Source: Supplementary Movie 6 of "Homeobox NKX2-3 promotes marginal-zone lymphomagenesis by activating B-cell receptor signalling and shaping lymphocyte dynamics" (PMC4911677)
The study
The authors made transgenic mice that express human NKX2-3 in lymphocytes and compared their B cells with wild-type (WT) B cells at several ages, including how the cells behave on artificial membranes.

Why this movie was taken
It is the 18-month-old, with-chemokine condition of a set covering three ages, with and without CXCL12. Spleen B cells from WT and transgenic mice were mixed 1:1 and settled on a planar lipid bilayer carrying the adhesion molecule ICAM-1 and coated with the chemokine CXCL12. Left panel: DIC (cell shape). Right panel: IRM of the same field, which reports contact between cell and membrane. WT cells were labelled with SNARF-1 (red), transgenic cells with CFSE (green); red and green dots and their 'dragon tail' lines are overlaid tracks. Methods give one image every 8 s for 15 min, but the file has only 35 frames and the caption says 3 frames/s (perhaps playback), so the real time span is uncertain. No clock or scale bar is visible.

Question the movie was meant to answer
How do WT and transgenic B cells from 18-month-old mice compare in shape, membrane contact and movement when CXCL12 is present?

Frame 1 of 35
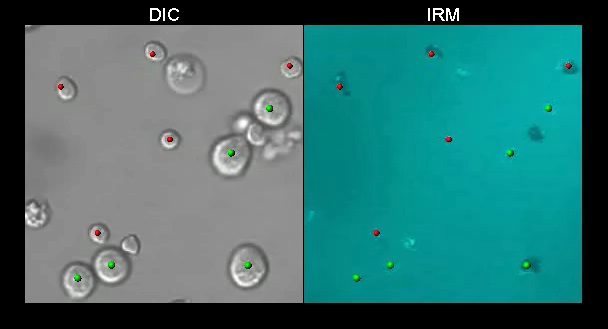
Spleen B cells are resting on an artificial stand-in for a vessel or stromal surface, which offers only an adhesion ligand and a chemokine. In lymphocytes generally, CXCL12 acts through CXCR4 and Gi signalling to activate Rap1 and talin, switching the integrin LFA-1 to a state that grips ICAM-1, while Rac-driven actin assembly polarizes the cell for crawling. IRM darkens where the plasma membrane lies very close to the bilayer, so it reads out attachment. The test is whether NKX2-3 changes that response in old B cells.

The two genotypes already differ. The five tracked transgenic cells are round and about twice the diameter of the WT cells, which suggests growth into blast-like or transformed cells, though this frame cannot show which. Three of five WT cells have dark contacts, and two of these look slightly elongated, consistent with early polarization; the other two are round without clear contact. Only one transgenic cell, the isolated one, has a distinct dark footprint, small for its body. The dark patch between two transgenic cells lies under a small untracked cell. Large cells therefore can sit on the bilayer with little close adhesion, but one frame cannot show whether any cell is migrating.

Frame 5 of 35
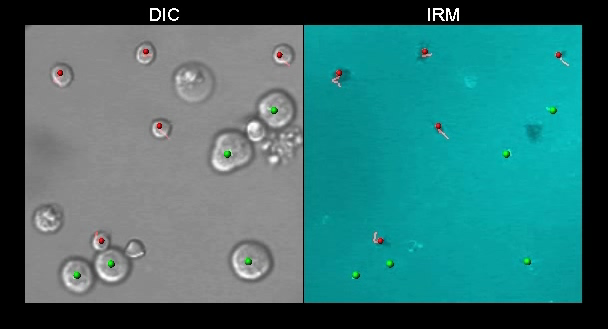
WT cells are converting adhesion into short-range crawling, while the transgenic cells hardly travel. The central WT cell, which had no clear contact at the start, gains a small dark footprint at once, loses it again by the end, and moves about two-thirds of a cell diameter, so its grip is brief. The WT cell near the transgenic pair also gains a faint contact and moves up against its larger neighbour. The WT cell at the upper left keeps its contact but wavers in direction, as expected if CXCL12 is uniform and gives no gradient to follow. Two loose, untracked cells drift differently from most WT cells, so passive flow is an unlikely explanation.

The transgenic cells are not inert. One in the cluster pushes out a pointed bulge that broadens, then indents into a lobed shape, yet it shows no dark footprint and makes little headway. Its actomyosin cortex is probably active but not coupled to ICAM-1 for traction. The isolated transgenic cell rounds up as its footprint fades almost completely, so its initial adhesion was not stable.

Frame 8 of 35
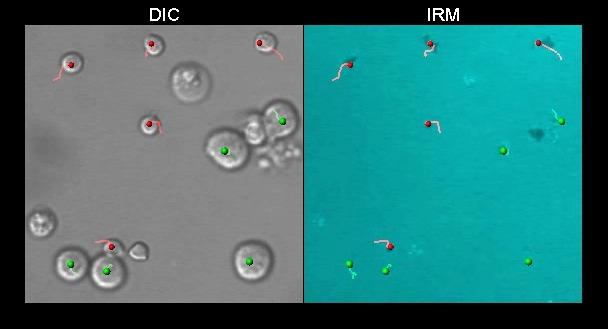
WT cells continue to crawl, apparently by renewing adhesions as they advance. The upper-right WT cell goes fastest: it elongates and travels nearly one cell diameter on a fairly straight path, its dark contact lying behind the front, as expected of a polarized lymphocyte. The upper-left cell's contact shrinks, almost vanishes, then reappears as it moves, which suggests LFA-1–ICAM-1 bonds turning over rather than anchoring it. The WT cell beside the transgenic pair darkens and enlarges its footprint as it rounds its large neighbour, then loses it in the last step, so its slide begins with real grip on the bilayer. The central cell turns and keeps moving with no visible contact throughout, so weak or brief attachment may suffice, although some drift is possible.

Three transgenic cells now shift by up to about a third of their own diameter. None gains a clear footprint, and all three touch other cells, so jostling is as plausible as crawling. The isolated transgenic cell stays round and still, while the lobed one pushes out a small new point without real progress.

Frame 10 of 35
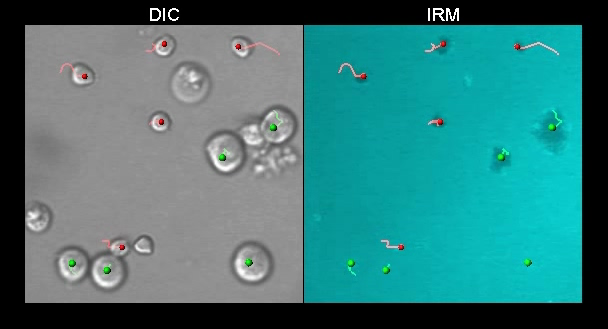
Two transgenic cells in the right-hand cluster now attach closely to the bilayer, so large transgenic cells can engage the surface even though they did so late. Both lacked a clear footprint; each gains one in the next frame and enlarges it in the following one. One contact becomes about as broad as its cell, and the lobed cell's is smaller and irregular. The other three transgenic cells stay unattached, which argues against a focus shift. LFA-1 binding ICAM-1, with cortical actin spreading the membrane, is the likely cause, although settling or a push from neighbours could contribute. The small cell between them loses its own contact meanwhile. The lobed cell's earlier failure to grip was therefore temporary.

Adhesion has not yet become travel: these two cells shift by a third of their diameter or less. WT cells carry small contacts and move farther for their size. The upper-left WT cell turns and elongates, while the central one reverses and regains a faint contact, which favours active crawling over drift.

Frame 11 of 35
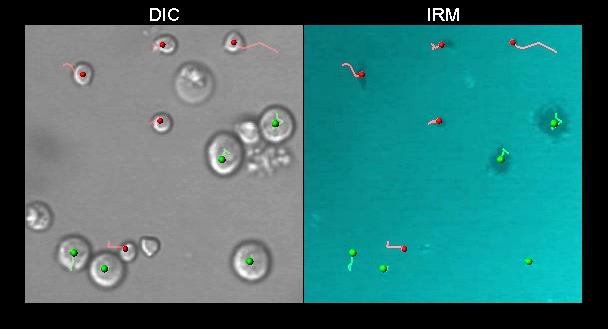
The two attached transgenic cells in the right-hand cluster are consolidating their grip rather than setting off. The broad contact becomes rounder and more centred under its cell. The lobed cell smooths into an oval as its irregular footprint also rounds up. Fairly symmetric adhesion with no clear leading edge suggests that LFA-1 holds these cells while actin pushes in no dominant direction, so they spread in place; this polarity explanation is a guess.

The largest transgenic step comes from a cell without a footprint: the left member of the lower pair shifts by about a third of its diameter along its neighbour, more like rolling or jostling than crawling.

The upper-right WT cell still advances, turning slightly with little visible contact, while the top-middle WT cell elongates over a shrinking one. The WT cell beside the pair has no footprint and shifts the same way as two untracked cells, so drift may explain part of its track, a caution for the earlier reading of it as sliding.

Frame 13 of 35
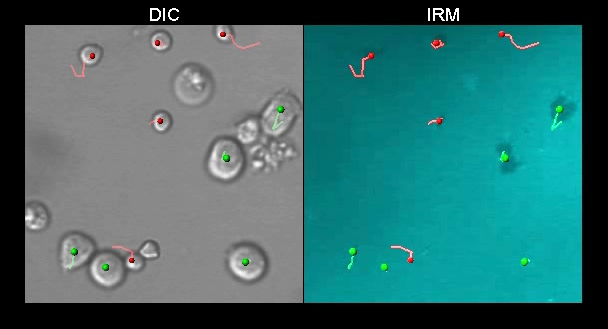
One transgenic cell in the right-hand cluster now polarizes and starts to crawl, so its in-place spreading was a prelude to movement, not a stall. The upper cell stretches from round to elongated, develops a ruffled edge on its advancing side and shifts nearly half its diameter. Its broad contact narrows and moves forward with it, which favours traction over a push from neighbours. Probably Rac-driven actin has become concentrated on one side while LFA-1 bonds release behind. Its lobed neighbour stretches its contact into two connected patches but barely moves, perhaps because they pull against each other.

In the lower pair, the left transgenic cell becomes angular, with one tapered corner, yet gains neither contact nor ground; shape change alone does not give traction.

The upper-left WT cell turns sharply and covers almost a diameter as its footprint fades to a trace; the IRM background begins to dim around the upper WT cells, so faint contacts there are harder to judge from now on. The WT cell beside the pair rounds its large neighbour, outpacing the nearby untracked cell, so drift alone now looks less likely.

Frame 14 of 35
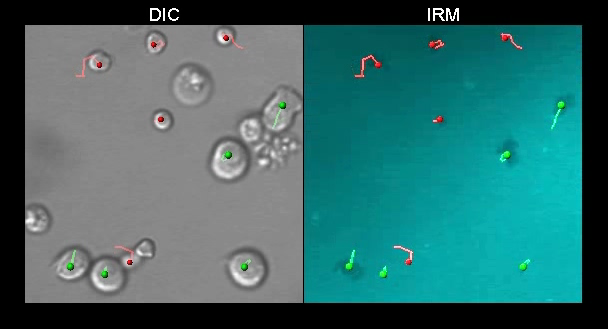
A third transgenic cell now grips the bilayer. The left member of the lower pair, angular and unattached a moment ago, becomes an oval with a tapered extension on its outer side, gains a dark footprint and shifts by nearly half its diameter. Its shape change thus preceded adhesion, perhaps by bringing LFA-1-bearing membrane close enough to bind ICAM-1. Crawling is not established: the cell returns along its previous step, and its unattached neighbour and the isolated transgenic cell shift less but the same way, so drift or jostling may contribute.

The polarized cell of the right-hand cluster keeps a blunt front and edges forward as its contact shrinks, consistent with bonds releasing. Its neighbour's two patches merge into a broader contact as it rounds up with little travel, perhaps because the opposing pulls have eased.

The upper-left WT cell keeps moving, with a faint contact returning. The upper-right WT cell reverses slightly, so its earlier persistence was temporary.

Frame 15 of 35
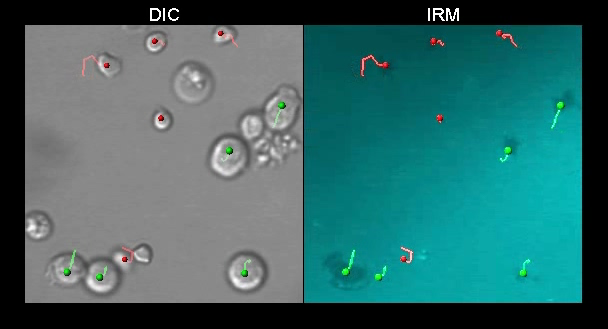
The left transgenic cell of the lower pair now spreads hard onto the bilayer: its footprint grows in one step from a small patch to an area about as wide as the cell, reaching past the outer side, where the cell body thins into a ragged margin. This strengthens the idea that its earlier extension led to adhesion. Probably Rac-driven actin pushes the membrane outward while new LFA-1–ICAM-1 bonds hold it down. Its small shift is not evidence of crawling, because the isolated transgenic cell and two untracked cells nearby move the same general way, which favours drift.

Adhesion is weakening in the lobed cell of the right-hand cluster: its contact shrinks toward one side and the cell edges that way, perhaps beginning to polarize. Its upper neighbour keeps patchy contact but pauses.

The upper-left WT cell becomes angular and advances about a third of its diameter, and the upper-right one resumes its course, so its reversal was brief.

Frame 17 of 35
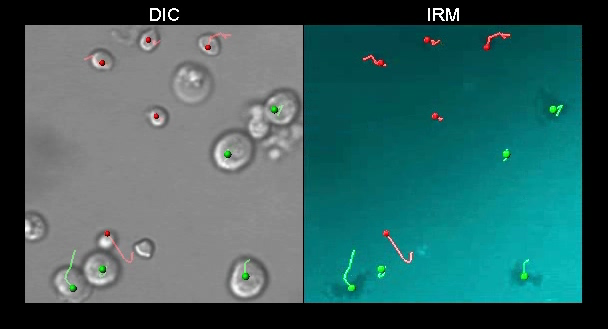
Attachment is being redistributed among the transgenic cells rather than rising steadily. The isolated one, which lost its early footprint, grips again: a small dark contact appears, then broadens, while its body becomes slightly egg-shaped but hardly moves. Meanwhile the lobed cell's contact shrinks and disappears, so the edging I read as possible polarization was instead the start of release. Its upper neighbour loses its elongated front and rounds up over a wider, patchy contact, backing up slightly. Polarity therefore seems as reversible as adhesion, perhaps because Rac activity does not stay confined to one side.

The left cell of the lower pair first spreads further, its footprint forming a patchy skirt wider than its body, then pulls in and moves over a third of its diameter with the footprint shifting the same way. The cell is now at the edge of the view, so part of that contact may be hidden. Its unattached partner moves the opposite way, so traction is now more plausible than drift.

The WT cell beside them travels over one diameter along that partner without a bilayer footprint, while the nearby untracked cell barely shifts; it may be crawling on its neighbour's surface. The upper-right WT cell turns and also covers nearly a diameter. Little contact can be read under the upper WT cells, partly because the IRM background there has darkened strongly.

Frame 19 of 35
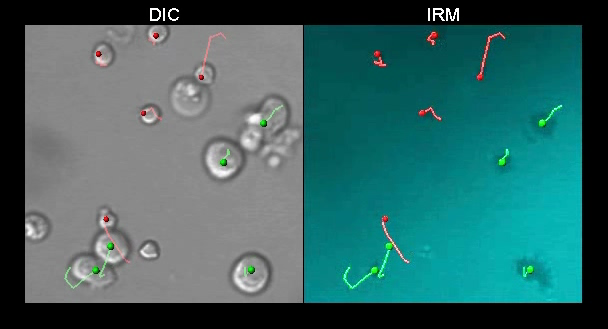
The left transgenic cell of the lower pair lets go of most of the bilayer as it moves. Its broad contact first shifts beneath the side facing its travel, where a thin sheet of membrane spreads out, then fades almost to nothing while the body swings toward its partner by more than half a diameter. The contacted first step fits traction at the front; release of LFA-1 bonds with contraction of the spread cell, or adhesion between the two cells, could explain the second, nearly uncontacted one. The partner, without a footprint of its own, shifts away by a similar distance and the WT cell beyond it moves too, so pushing along the chain can explain part of that WT track, weakening my idea of crawling on its neighbour.

Other transgenic cells use their grip differently. The upper cell in the right-hand cluster elongates again and carries its contact forward, the lobed cell regains a small footprint, and the isolated cell holds a broad contact almost in place.

The upper-right WT cell travels more than one diameter to a large untracked cell, which then shifts the same way, perhaps pushed.

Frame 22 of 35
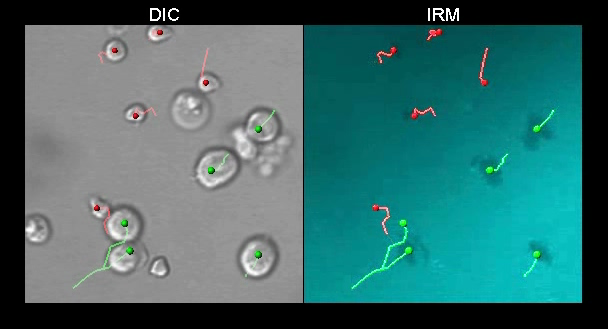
The left transgenic cell of the lower pair now makes the clearest crawl by any transgenic cell: it advances about one diameter behind a thin, broad leading margin. The advance begins with almost no footprint, then a dark contact forms and enlarges under the front half, consistent with actin-driven protrusion that LFA-1 secures afterwards. Its round partner moves about three-quarters of a diameter without a footprint, more likely pushed or carried.

The other transgenic cells also turn adhesion into movement. The lobed cell becomes oval, sprouts fine projections at its advancing end and shifts over a third of its diameter as its contact broadens there. The isolated cell moves about a third of its diameter with its footprint. The upper cell in the cluster rounds up instead.

The upper-left WT cell reverses and moves nearly a diameter, the central one regains contact, and the upper-right one slows beside the large untracked cell. The mobility gap between genotypes has therefore narrowed, at least briefly.

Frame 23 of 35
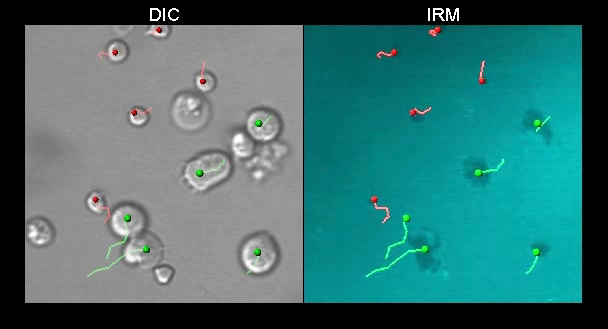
Two transgenic cells keep crawling, so the mobility seen a moment ago is sustained rather than a single jump. The leading cell of the lower pair advances nearly half a diameter as its thin margin widens into a broad sheet, with the thick body bunched behind and the footprint enlarging beneath the sheet. Adhesion is therefore concentrated at the front, probably where Rac-driven actin pushes membrane out and LFA-1 holds it to ICAM-1; in migrating T cells, LFA-1 of intermediate and high affinity likewise sits at the leading edge and mid-body and low-affinity LFA-1 at the rear (PMC4136924). The small untracked cell ahead is displaced, perhaps pushed. The lobed cell stretches further, with a ruffled front over a compact contact and a rear half that shows little close attachment, and moves about a third of a diameter.

Grip still does not guarantee travel: the upper cell of the right-hand cluster backs up slightly over a broad patch with a trailing arm, and the isolated cell nearly stalls on its footprint.

Among WT cells, the central one keeps its contact yet makes little headway, and the upper-right one rounds up without visible contact. Only the one beside the pair moves nearly half a diameter.

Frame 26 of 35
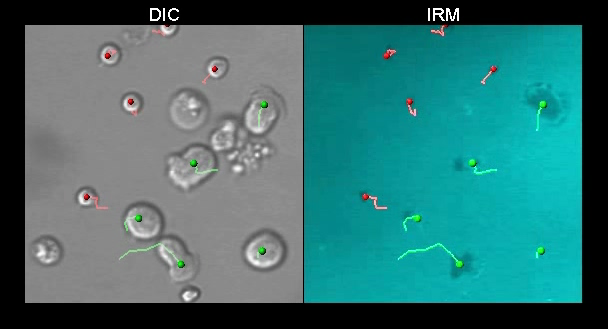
A transgenic cell from the right-hand cluster has now joined the crawlers: the upper cell, previously backing up over its patch, elongates and moves about half a diameter away from the cluster. A thin, ruffled sheet spreads around its front above a broadened contact, suggesting that Rac-driven protrusion and LFA-1 adhesion are now aligned.

The leading cell of the lower pair turns and covers about another diameter. Its footprint contracts beneath the front while its thick body lengthens behind, consistent with forward adhesion and rear release. Its round partner moves only about a third of a diameter, so the two are not simply drifting together. The lobed cell bends behind a broad, ragged front, but its contact shrinks and progress is limited. The isolated cell loses its footprint and rounds up.

The WT cell beside the pair briefly elongates and moves about half a diameter away, opposite to a nearby untracked cell, which favours crawling over drift or pushing. The upper-right WT cell reverses by about three-quarters of a diameter without clear contact.

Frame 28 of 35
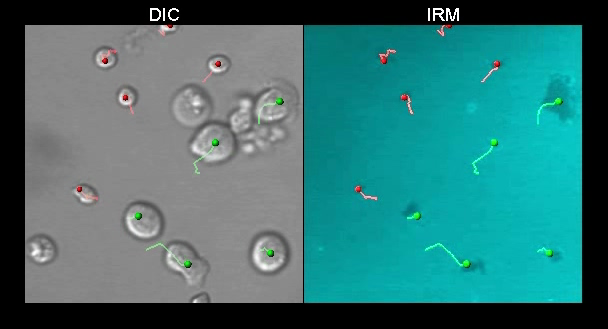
The round partner in the lower pair, the last transgenic cell without a clear bilayer contact, now grips: a dark footprint grows under one edge while the cell becomes slightly oval but barely moves. All five tracked transgenic cells have therefore made close contact at some point, probably through LFA-1 on ICAM-1, so being large does not prevent attachment; whether it delays or weakens attachment cannot be judged from five cells.

The lobed cell shows what happens when grip fails. Its footprint vanishes and its body recoils about two-thirds of a diameter toward the cluster, mostly in the first step, while its ragged front collapses to a short point. Myosin contraction after LFA-1 release is a likely cause, so this travel is not traction-based crawling.

The upper cell of the cluster keeps crawling over a broad contact reaching under its frontal sheet. The leading cell separates from its partner, narrowing its front to a ragged tongue above renewed contact, but slows. The isolated cell regains a footprint.

The WT cell beside the pair stretches and advances about half a diameter; other WT cells move less.

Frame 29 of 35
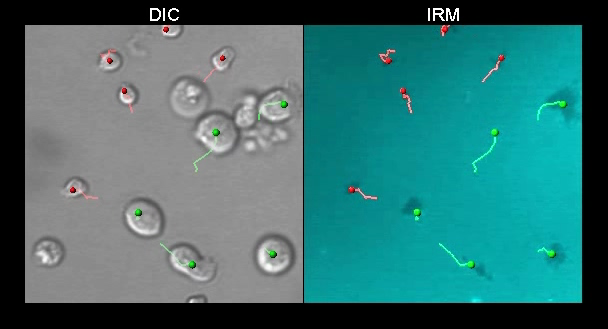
The lobed cell keeps moving after losing its grip, drifting about a quarter of its diameter into the cluster as it rounds up to one small point, still without a footprint. Cortical tension pulling a detached cell toward a sphere probably explains the shape. It explains the travel less well, because the large untracked cell ahead and two WT cells beyond shift roughly the same way. Pushing or local drift may therefore contribute, which tempers my recoil reading.

Attached transgenic cells differ in how they use their contacts. The leading cell of the lower pair replaces its ragged tongue with a smooth, curved sheet, but its footprint thins to a streak and it gains little ground, suggesting protrusion outpacing LFA-1 engagement. The upper cell of the cluster rounds up as its frontal sheet becomes hard to see, yet stays broadly attached. The round partner holds its new contact, and the isolated cell's footprint broadens without travel.

The WT cell beside the pair advances about a third of its diameter, opposite to the nearest untracked cell, again favouring crawling.

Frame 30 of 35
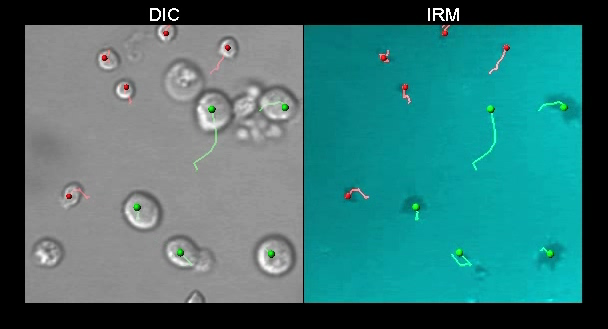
The leading cell of the lower pair loses its polarity. Its curved sheet collapses into a small granular bulb joined to the body by a constriction, and the thick body draws back toward its partner by about a quarter of a diameter. Only faint contact remains, under the bulb, so the former front has become a tether. Weak LFA-1 engagement followed by myosin contraction would explain this, as would a polarity reversal that turns the bulb into a trailing uropod; one step cannot separate them.

The lobed cell travels over half its diameter, still without a footprint, as its point smooths into a rounded flank. The large untracked cell ahead is displaced the same way by a similar distance, while the loose granular cell near the lower pair stays put, so pushing or local drift is more plausible than field-wide flow.

Firmly attached transgenic cells stay put: the isolated cell's footprint spreads with spiky edges, while the round partner's broadens. The WT cell beside the pair turns, tapers and advances about a third of its diameter.

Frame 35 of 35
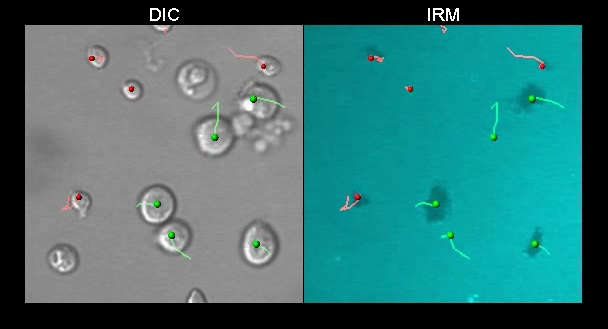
The collapsed front of the leading transgenic cell is pulled in rather than becoming a lasting uropod: after one brief re-extension over a small contact, its bulb merges with the body, and the cell rounds up against its partner without a footprint. Myosin contraction after LFA-1 release now seems likelier than my polarity-reversal alternative, although the body also moves away from its old front.

Other transgenic cells regain traction. The partner shifts over a third of its diameter with its broad, ragged contact, and the isolated cell moves a similar distance, tapering over a narrower contact. The upper cluster cell reverses by most of a diameter, its footprint relocating beneath a newly fringed front. The lobed cell reverses without contact, so its cause remains unclear.

The upper-right WT cell travels over one and a half diameters on small contacts that come and go, the upper-left one enlarges its contact while moving less, and the WT cell beside the pair grips, turns back and trails a uropod-like tail. Here, large transgenic cells adhere broadly but intermittently and can crawl; WT cells use smaller contacts and often travel farther for their size. Ten cells cannot establish a genotype effect.

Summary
In lymphocytes generally, CXCL12 acts through CXCR4 and Rap1, talin and kindlin-3 to activate LFA-1 (PMC9179313), and through Rac to polymerize actin (PMC12756398); here ICAM-1 supplies the grip. WT cells began moving early (frames 2–10), on small contacts that came and went. Transgenic cells, nearly twice as wide, started round, and only one had a clear footprint. Two attached at frame 9 and spread largely in place, a third gripped at frames 14–15, and the isolated one regripped at frames 16–17. One transgenic cell crawled about one diameter in frames 19–22 behind a thin sheet, with contact concentrated at its front through frame 26; a cluster cell also advanced. The last transgenic cell gripped by frames 27–28. The leading cell's front collapsed at frame 30, and by frame 35 it was round and detached, probably after LFA-1 release and myosin contraction, while three others remained attached. Frame numbers are the only safe clock: at 8 s per image the file spans about 4.5 min, but if it covers the full 15 min the interval is about 26 s.

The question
The movie answers partly. Shape: transgenic cells are larger throughout (frames 1–35) and, when polarized, form broad ruffled sheets (frames 22–28); WT cells stay small, round or slightly elongated. Contact: transgenic footprints are often broader but intermittent (frames 11, 17, 35); WT ones are small and often not visible, partly because the IRM background darkens around the upper WT cells (about frames 13–25). Movement: absolute track lengths are about equal, so WT cells move roughly twice as far for their size (about a quarter versus an eighth of a diameter per frame), while one transgenic cell has the largest net displacement of any tracked cell. Five cells per genotype, contacts between cells and possible drift prevent a firm genotype comparison. In the companion 18-month movie without CXCL12, transgenic cells are also large, and some grip, form sheets and crawl, so none of these abilities can be credited to CXCL12. In the 12-month movie with CXCL12, many transgenic cells are already spread and moving at the start, so the round, late-gripping start may relate to age, though each condition is one field.

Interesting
1. Broad adhesion often came without travel (frames 11, 17, 29). LFA-1 engagement may be uncoupled from stable polarity in transgenic cells. Confidence is moderate for the pattern, low for the mechanism. Test: image F-actin and open-conformation LFA-1 alongside IRM, with and without LFA-1 blockade.

2. In the leading transgenic cell, protrusion preceded contact, and its front collapsed when contact faded (frames 14–15, 18–22, 29–30). LFA-1 may stabilize protrusions that actin starts. Confidence is moderate for the sequence, but it rests mainly on one cell. Test: inhibit Rac, Arp2/3 or myosin II, and vary ICAM-1 density.

3. Some WT cells moved with little visible contact; the upper-right one looped back near its start (frames 1–35). They may use brief or weak adhesions that this IRM misses, or be partly carried by flow or neighbours. Confidence is low. Test: faster, evenly lit IRM or TIRF, inert beads to measure flow, CXCR4 blockade and ICAM-1-free bilayers.

